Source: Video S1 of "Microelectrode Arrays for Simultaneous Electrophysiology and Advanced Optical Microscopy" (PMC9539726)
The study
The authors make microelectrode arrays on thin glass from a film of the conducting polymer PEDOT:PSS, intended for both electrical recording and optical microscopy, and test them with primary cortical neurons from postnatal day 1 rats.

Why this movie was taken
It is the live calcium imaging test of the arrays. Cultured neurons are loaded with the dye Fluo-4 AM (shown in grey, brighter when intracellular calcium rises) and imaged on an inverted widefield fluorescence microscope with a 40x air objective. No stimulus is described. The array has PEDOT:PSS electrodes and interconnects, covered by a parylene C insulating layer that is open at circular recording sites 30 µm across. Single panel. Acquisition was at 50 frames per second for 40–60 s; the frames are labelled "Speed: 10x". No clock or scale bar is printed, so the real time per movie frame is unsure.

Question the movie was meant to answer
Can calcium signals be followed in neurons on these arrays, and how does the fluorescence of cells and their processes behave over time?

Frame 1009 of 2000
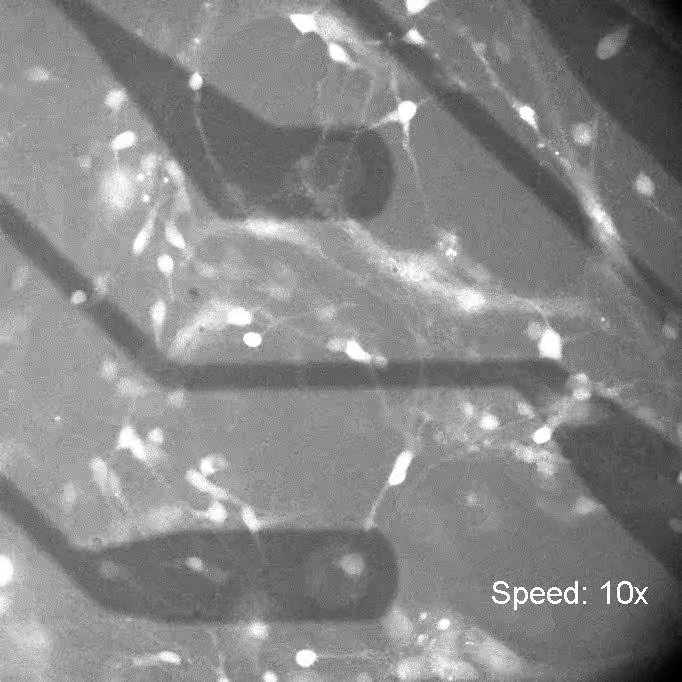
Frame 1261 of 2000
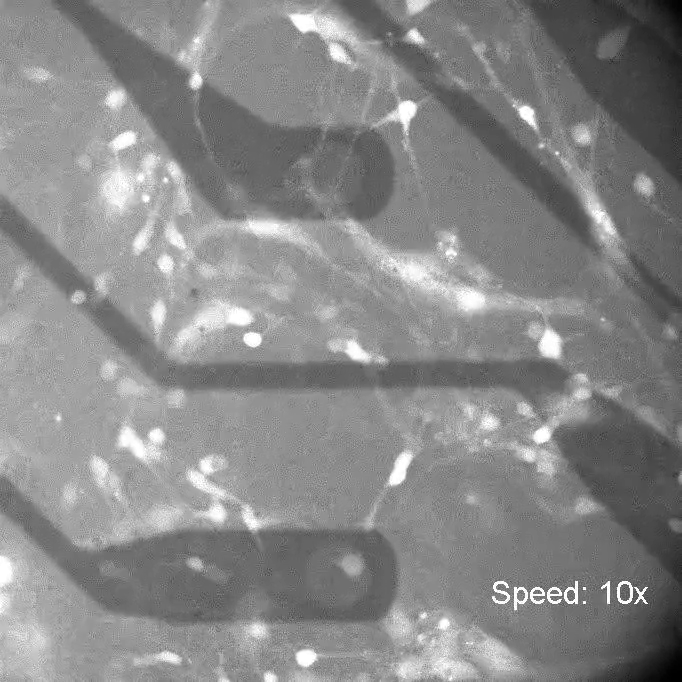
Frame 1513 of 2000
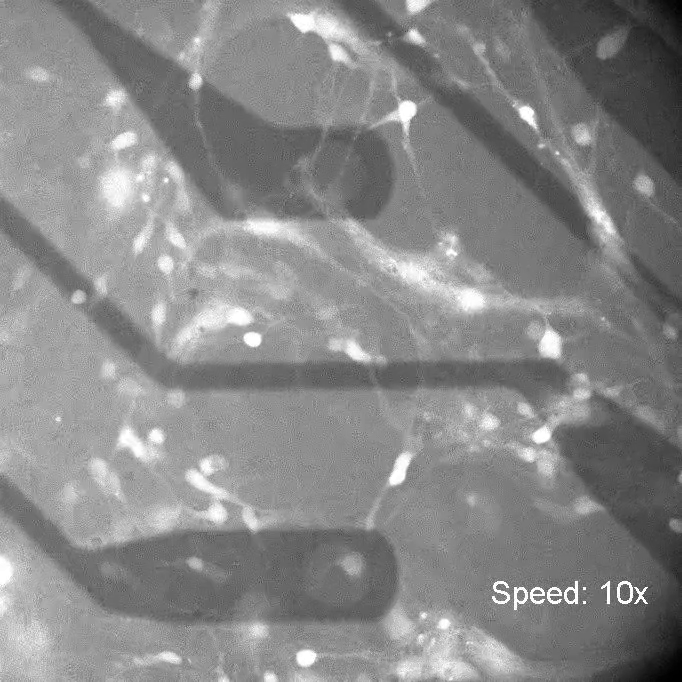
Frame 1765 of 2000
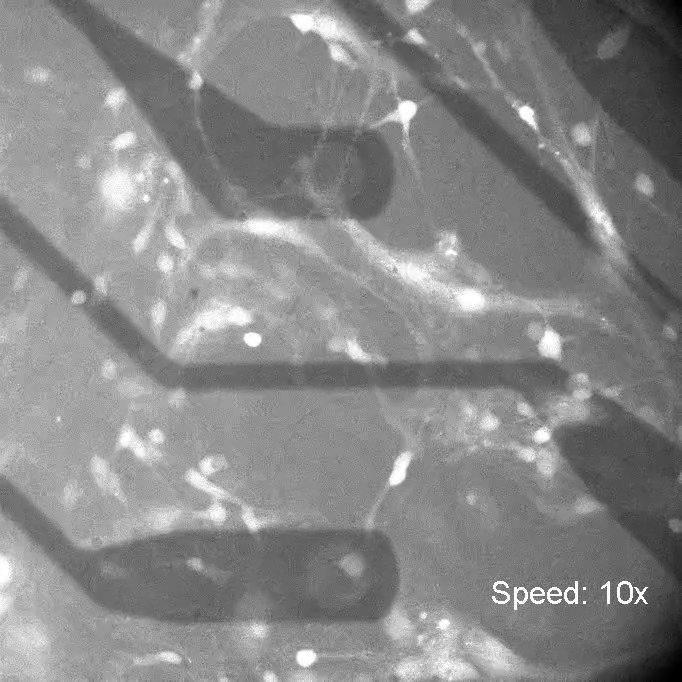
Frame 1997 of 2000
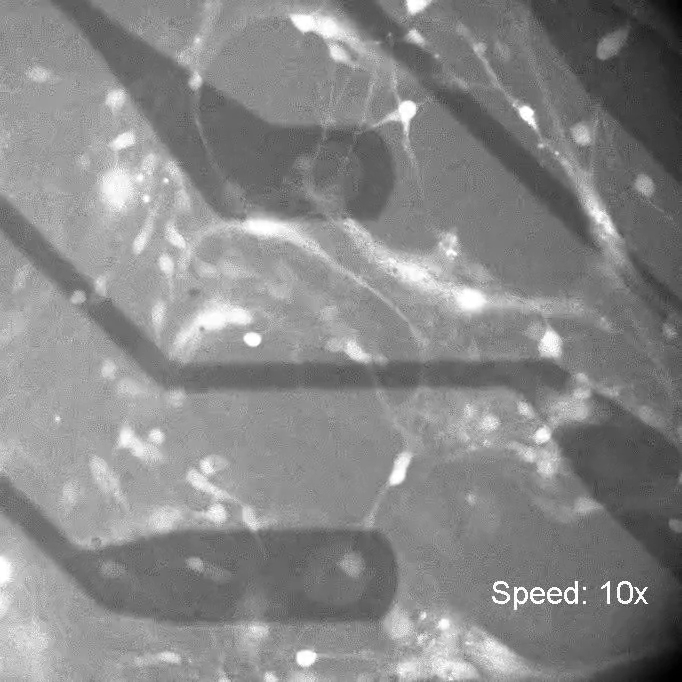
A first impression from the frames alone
Calcium wave starts in mid-process and spreads both ways along one elongated cell just after the fifth burst. The frames show the process brightening first in its middle at about 1881–1889, then spreading toward the soma and toward the interconnect at roughly 15–20 µm/s (assuming a 30 µm site and one acquired frame per movie frame). By 1939 and 1997 it is a continuous bright line, while the soma gains little and late. From established knowledge, spike-driven calcium entry fills a neurite almost at once, whereas store release through IP3 receptors regenerates at about this speed. Inference: this is a local store-release wave, probably in a glial cell, that may be set off where the process meets active synapses. It stays within one cell, so it is an intracellular event and not the usual cell-to-cell astrocyte wave. A neuronal dendrite with a store-release wave is also possible. The timing could be chance, because four earlier bursts had no such follower.

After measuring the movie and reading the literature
Slow calcium spread from mid-process in a cultured cell
In one process in a rat cortical culture, calcium dye signal rose first at a midway point and crept both ways at about 10-17 micrometres per second while fading with distance; the cause, the cell type and any link to the network burst are untested.

What could not be settled comes first. No blocker, marker or repeat recording exists, so store release, glial identity and mechanism are untested. Two tests that could be run did not support the stronger reading. A travelling source with ordinary diffusion (20 µm2/s) fits no better than one simultaneous source with fast diffusion (about 68 µm2/s): 13 of 24 positions, p = 0.51. And the burst trigger rests on 1 of 5 bursts, among 61 slow rises in the movie of which 9 start near a burst against 5.1 by shuffling, p = 0.07.

What is seen is firm for this one process. The paper's Fig. 4b trace fixes one movie frame at 20 ms and its scale bar gives about 0.36 µm per pixel. A kymograph along the long process below the upper electrode shows a V: fluorescence rises by 21% mid-process from about frame 1875-1880, then spreads toward the soma and toward the interconnect at 10-17 µm/s depending on threshold. Two of two burst-driven line scans show no such ordered spread, though one is dim and a group of neurons at burst 1 is itself spread over 20 frames. Background and a random line are flat.

The spread fades from 36 grey levels to under 9 within about 25 µm, and the rise slows with distance. The soma is clipped on the display, so its small gain says little; the unsaturated stretch beside it gains 3-4%. I favour local store release with at most partial regeneration, an abortive wave, at about 50%. Passive spread from a focal release (30%) and a neuronal event (15%) remain open. With D free in both models the travelling one is better (16 of 24 positions), but it also needs fast diffusion.

Timing is ambiguous. The core's fitted onset follows the fifth burst by 0-0.2 s, yet it was silent at the four earlier bursts, a slow drift preceded it, and a whole-event detector dates the start to frame 1841, before the burst. A weaker centre-out spread in a neighbouring structure began nearly 4 s after burst 4; it is uneven and may be two structures.

The paper describes one boxed neuron and its plot ends at 35 s, before this event; the supplement has no calcium figure. Process-first astrocyte signals that die before the soma are known in vivo, and waves of 15-27 µm/s are cited for cultured astrocytes. What is new is one well-resolved two-way example. Raw 50 Hz data, longer recordings, GFAP/MAP2 staining and store blockers would decide.

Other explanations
1. Focal release plus passive spread only, no regeneration (30%). For: decrement, slowing rise, tie in a check. Against: needs D about 60-70 µm2/s, high for buffered calcium (established knowledge; IP3 itself diffuses faster); worse than the free travelling fit.
2. Neuronal dendrite with local synaptic entry or store release (15%). For: onset within 0.2 s of burst 5. Against: nothing at bursts 1-4. Not excluded, as there is no marker.
3. Two overlapping structures rising separately (5%). For: a diffuse patch below the process rises together with the core (onset 1878 v 1879.5). Against: ordered onset over about 40 µm.
4. Focus, bleaching, codec or splice artefact (under 2%). Codec refreshes are present. Against: flat neighbours and ordered onset over 60-100 frames.

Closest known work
Nearest: PMC11089000 (opened, passages). Same: astrocyte calcium starts in processes and some events decay before activating the soma. Differs: in vivo mouse hippocampus, GCaMP, slower, mainly inward. Left as new here: one unlabelled culture process with a two-way spread resolved at 50 fps.
PMC9856934 (opened, passages): rat hippocampal astrocytes, Fluo-4, cites 15-27 µm/s waves; between cells.
PMC4270452 (opened, passages): neuron-astrocyte cultures on electrode arrays, slow astrocyte versus fast neuronal signals, responses within 1.5 s of stimulation; somata only.
PMC6045568 (opened, passages): modelled abortive dendritic calcium waves; speeds about 1 µm/ms, far faster.
Not opened, abstracts only: PMC4300085 (abortive and propagating IP3-receptor waves, model), PMC11649242 (spatial threshold for astrocyte surge).

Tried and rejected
Burst-triggered averages at bursts 1-4: no hidden response in the core. Earlier impression of about eight slow events, none burst-locked: replaced by a count of 61, 9 near bursts, p = 0.07; this count may include neurons, especially around burst 1. Simple diffusion model and refits from several starts: regeneration not settled. Neighbour at frames 1477-1537: centre-out in two line-scan analyses but weak (5-13 grey), uneven (roughly 50 µm/s left, 16 right), and may be two structures. (108,572): a small process-first gradient, too weak. (200,50): onset map without clear order. Soma trace: saturated.

